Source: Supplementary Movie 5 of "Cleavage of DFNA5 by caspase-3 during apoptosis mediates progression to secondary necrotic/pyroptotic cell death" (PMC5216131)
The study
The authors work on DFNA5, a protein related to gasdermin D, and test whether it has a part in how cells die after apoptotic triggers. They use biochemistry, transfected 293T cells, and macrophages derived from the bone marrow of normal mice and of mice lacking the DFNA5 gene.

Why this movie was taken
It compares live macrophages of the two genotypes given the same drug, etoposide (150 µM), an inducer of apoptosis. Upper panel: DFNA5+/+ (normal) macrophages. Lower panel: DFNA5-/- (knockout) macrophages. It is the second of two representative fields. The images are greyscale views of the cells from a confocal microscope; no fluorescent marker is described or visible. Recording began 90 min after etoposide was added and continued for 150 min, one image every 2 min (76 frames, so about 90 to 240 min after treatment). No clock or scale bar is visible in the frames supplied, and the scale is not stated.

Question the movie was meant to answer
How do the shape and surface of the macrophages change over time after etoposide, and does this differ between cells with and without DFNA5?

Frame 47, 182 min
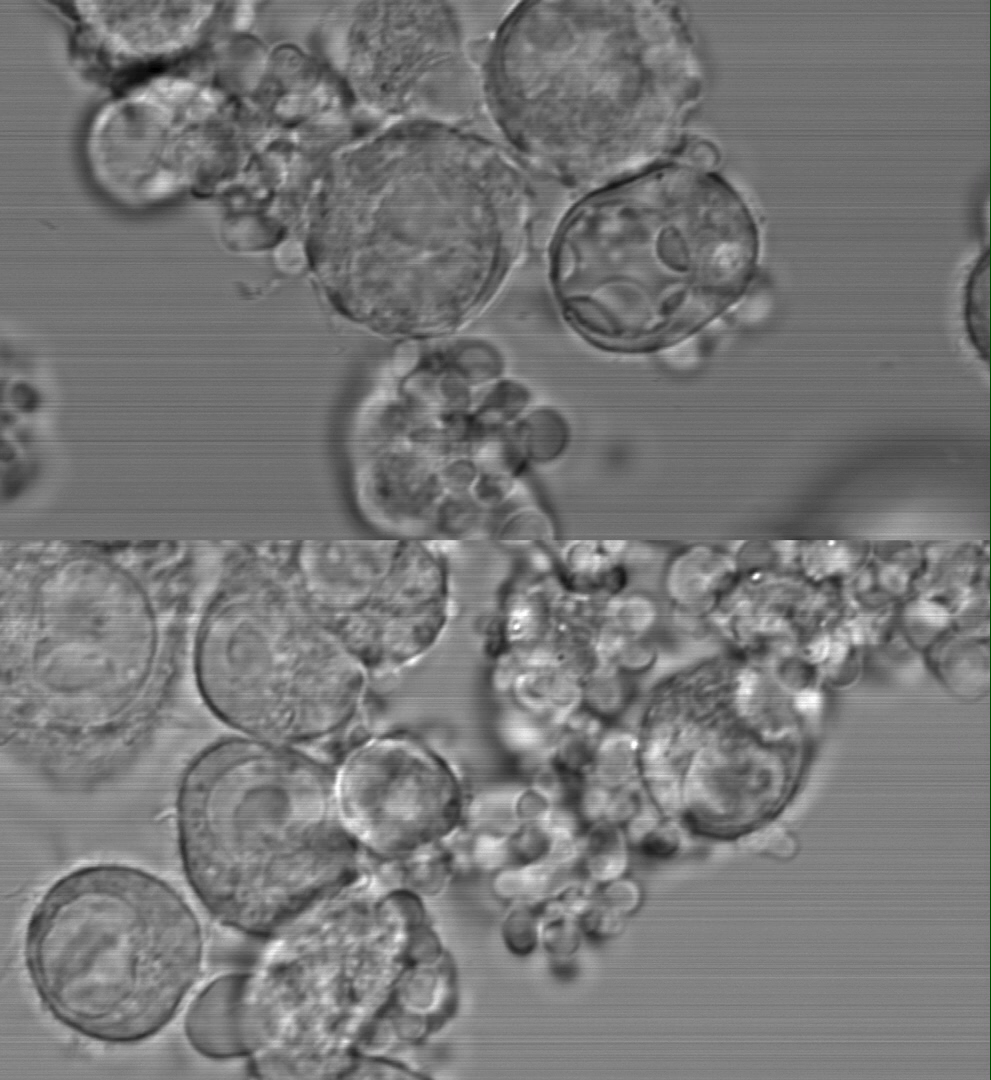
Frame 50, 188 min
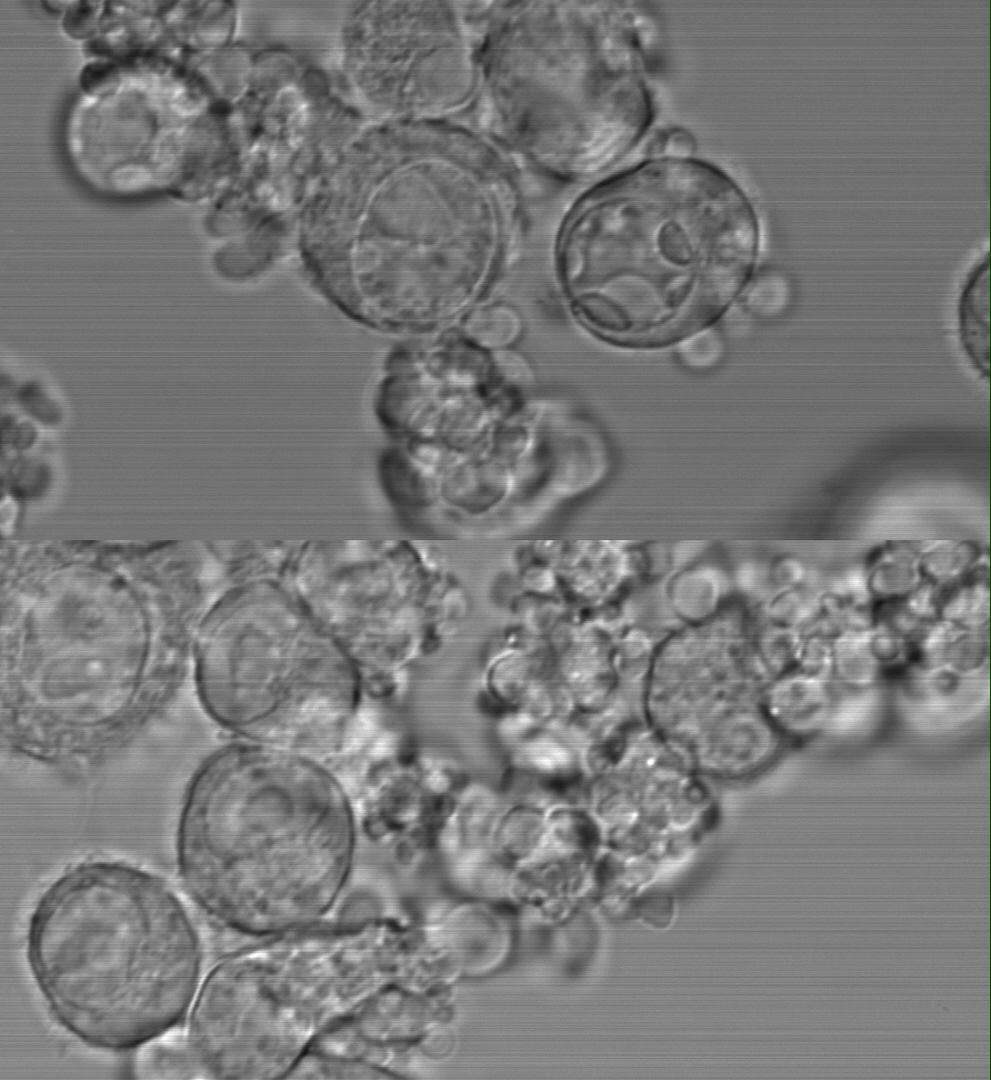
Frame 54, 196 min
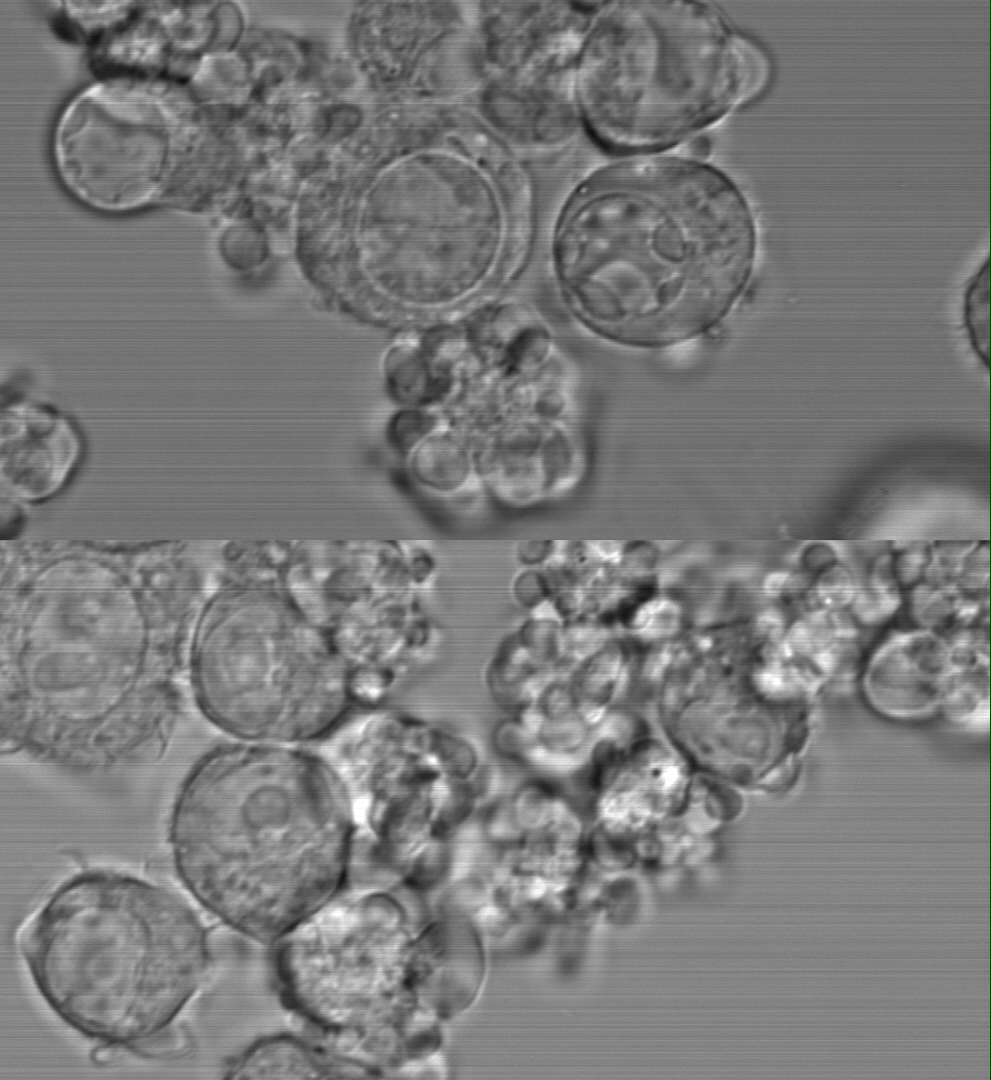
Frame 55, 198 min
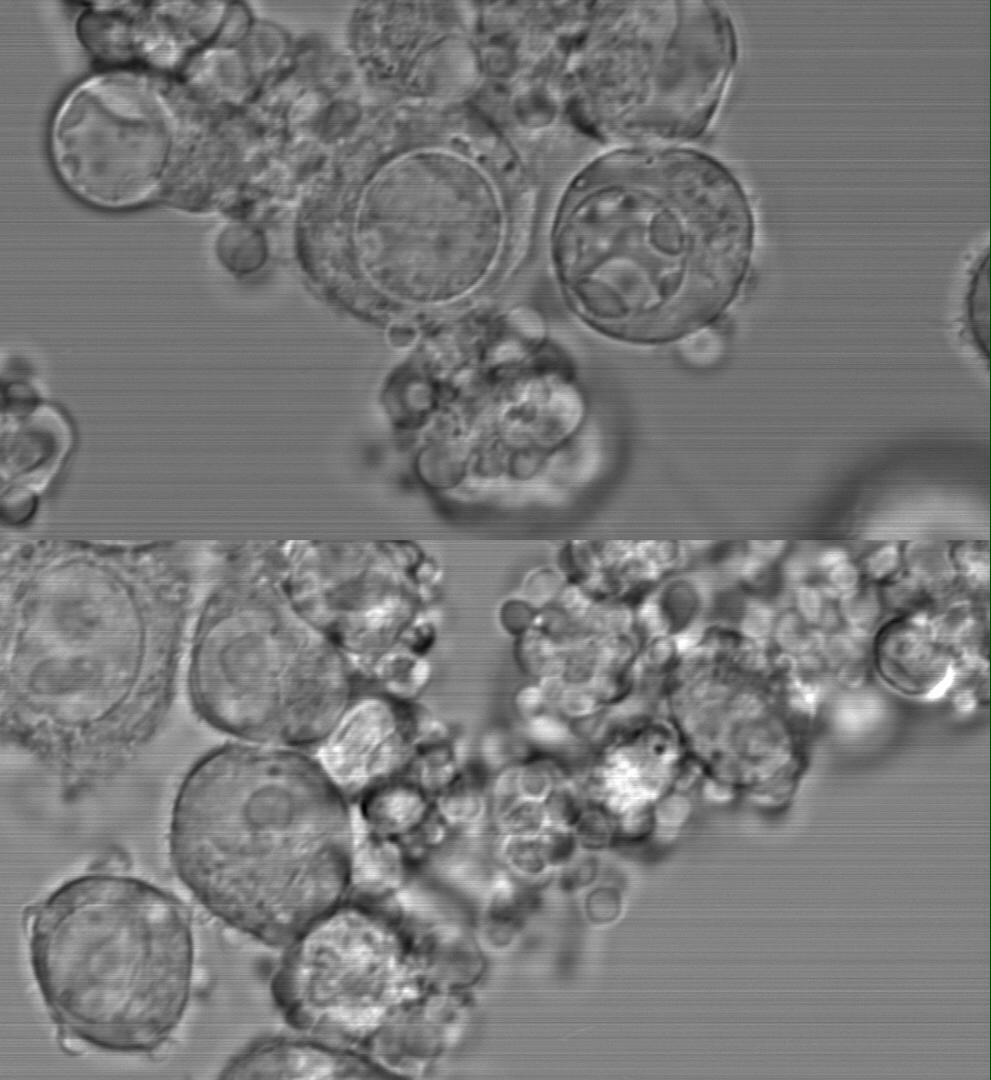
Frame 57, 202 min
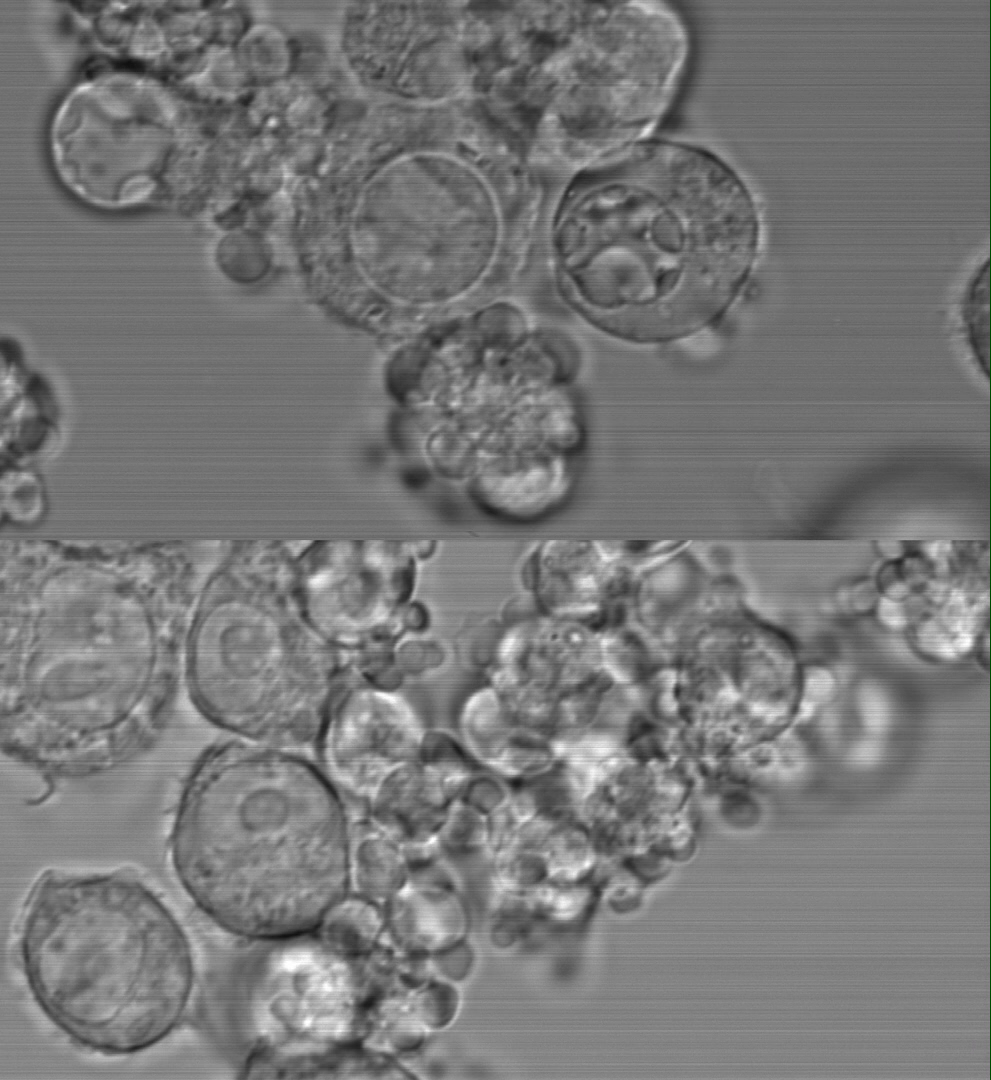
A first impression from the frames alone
A normal macrophage balloons and pales without passing through blebbing or fragmentation, and its nucleus stays round. Seen: every other normal cell that is followed blebs first. The central cell, which has the most contacts, keeps a continuous border. Its nuclear outline sharpens into a smooth circle at about 180-192 min. The cytoplasm then widens, a thin membrane lifts away from the granules, and contrast falls gradually. The nucleus does not enlarge, form crescents or break up, and small dark dots remain inside it to the end. Nuclear rounding seems to come before the widening. Known: DFNA5 pores are expected downstream of caspase-3, which usually also drives blebbing and chromatin collapse. Inference: pores may open before ROCK-driven contraction in this cell, or it may die by a caspase-independent or neighbour-induced necrotic route. Its widening begins before the first abrupt rupture next door at 210 min, so contents released by that rupture cannot be the trigger. Flattening could explain part of the widening.

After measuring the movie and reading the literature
One macrophage swells and pales almost without blebbing
After etoposide, one of 16 dying normal mouse macrophages skipped the vigorous surface blebbing and nuclear collapse of the others: its nucleus became nearly circular, the cell spread to about 1.5 times its area, and it then turned pale as if its contents had leaked out.

Etoposide usually takes these macrophages through vigorous blebbing and a condensed nucleus; normal cells may then balloon and lyse. The question is whether one normal cell skipped the first part. No marker for caspase-3, dye entry or DNA was used and no z-stack exists, so cause and volume are untested.

In one optical plane it did. Of seven dying normal cells in this field whose onset can be seen, six blebbed or condensed first and the central one did not; in the companion field none of nine did so. It is thus 1 of 16. It is not perfectly smooth: small rim bumps and ruffles appear between about 136 and 168 min. Its nucleus turns from oval to nearly circular by 188-196 min (axis ratio 0.81 to 0.95), without crescents or fragments. The cell widens from about 35,000 to 57,000 square pixels. That early widening rests on hand-placed outlines; an automatic trace of one free edge confirms expansion only from about 208 min. Cytoplasmic texture falls stepwise at 206-208 min, one frame before a neighbour ruptures. Swelling followed by leakage is the simplest reading, with some flattening possible.

The ending is familiar. Two normal cells in the companion field also became pale thin-walled balloons, one after its nucleus became a bright circle, but both had contracted or blebbed first. No knockout cell of about 16 did this, yet these counts are too small: 3 of 16 against 0 of 16 could be chance, and for a 1-in-16 route the knockout zero says almost nothing.

The first reader's idea that pores open before contraction fits but is untested; caspase-independent necrosis remains a serious rival, helped by the unusually intact nucleus. Neighbour influence was dismissed too firmly: the rupture at 210 min is too late, but a pale cell was already in contact early in the film. A large normal cell beside similar dead cells in the other field survives.

The paper describes blebbing followed by ballooning and does not mention an exception. Its flow data show a dye-permeable, annexin-negative class, about 7% of normal and 2% of knockout cells at 3 h, compatible with such a route but not proof.

Nearest is single-cell work on gasdermin D pyroptosis in macrophages, with swelling and nuclear rounding around rupture. DFNA5-linked lysis after DNA-damaging drugs is also known. What remains is one cell taking the direct route beside blebbing neighbours. Dye entry and a caspase-3 reporter in many cells of both genotypes would settle it.

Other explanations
1. Caspase-independent or other necrosis (drug, light, necroptosis), about 25%. For: no overt apoptotic stage, round nucleus. Against: ending resembles other normal cells. Absence in knockout panels is too few cells to exclude it. The paper sees necroptosis when caspases are blocked, which was not done here.
2. Blebbing outside the plane or cut short, about 15%. For: single plane; rim bumps at frames 24-40. Against: neighbours' blebs show in the same plane; no condensation seen in the followed nucleus.
3. Induced by dying neighbours as main cause, about 7%. The rupture at 210 min is too late, but a pale granular cell lies against its top from about frame 8-20 and blebbing cells touch it from about 150 min, so the first reader's exclusion covers only one neighbour. Against: a large normal cell touching pale dead cells in Movie 4 stays intact to the end; one cell only.
4. Flattening at constant volume, about 3% alone; may contribute to area. Against: loss of dark rim, texture step at 206-208 min, thin round border, nucleus not spreading. No z-stack, so volume is untested.

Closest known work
Nearest, opened: PMC6294780, single-cell pyroptosis in mouse macrophages. Same: swelling about 13 min before rupture, volume up to 50% more, nuclear rounding. Differs: caspase-1/GSDMD trigger; rounding coincides with dye entry, whereas here it is complete about 10-15 min before the contrast step (a different readout).
PMC5682879 (opened): pores, swelling and lysis separable in macrophages; blebbing apoptosis when GSDMD is absent.
PMC6797504 (opened): cisplatin/doxorubicin cause GSDME-linked lysis in macrophages; caspase-3 inhibitor suppresses about half. No single-cell order.
PMC6288192 (opened): GSDME does not limit disassembly in Jurkat/THP-1; a contrast.
Not opened: PMC7683309 (abstract), dose shifts H9c2 cells from blebbing to ballooning; PMC12697764 (abstract), GSDME-independent secondary necrosis; PMC12916272 (title/references), vesicle spread of pores.
Left as new: one cell taking the ballooning route directly beside blebbing neighbours under one apoptotic drug.

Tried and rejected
Duplicate frames, background or display change: rejected. Focus loss as sole cause: rejected; neighbours stay sharp. Strictly no surface change: rejected. Purely gradual paling: modified, step at frame 60. Rupture at 210 min as the first death next door: rejected. Knockout absence as proof of DFNA5 dependence: rejected on counts. Whole-outline automatic tracing: not usable because of debris; sector trace supports expansion only after frame 59.

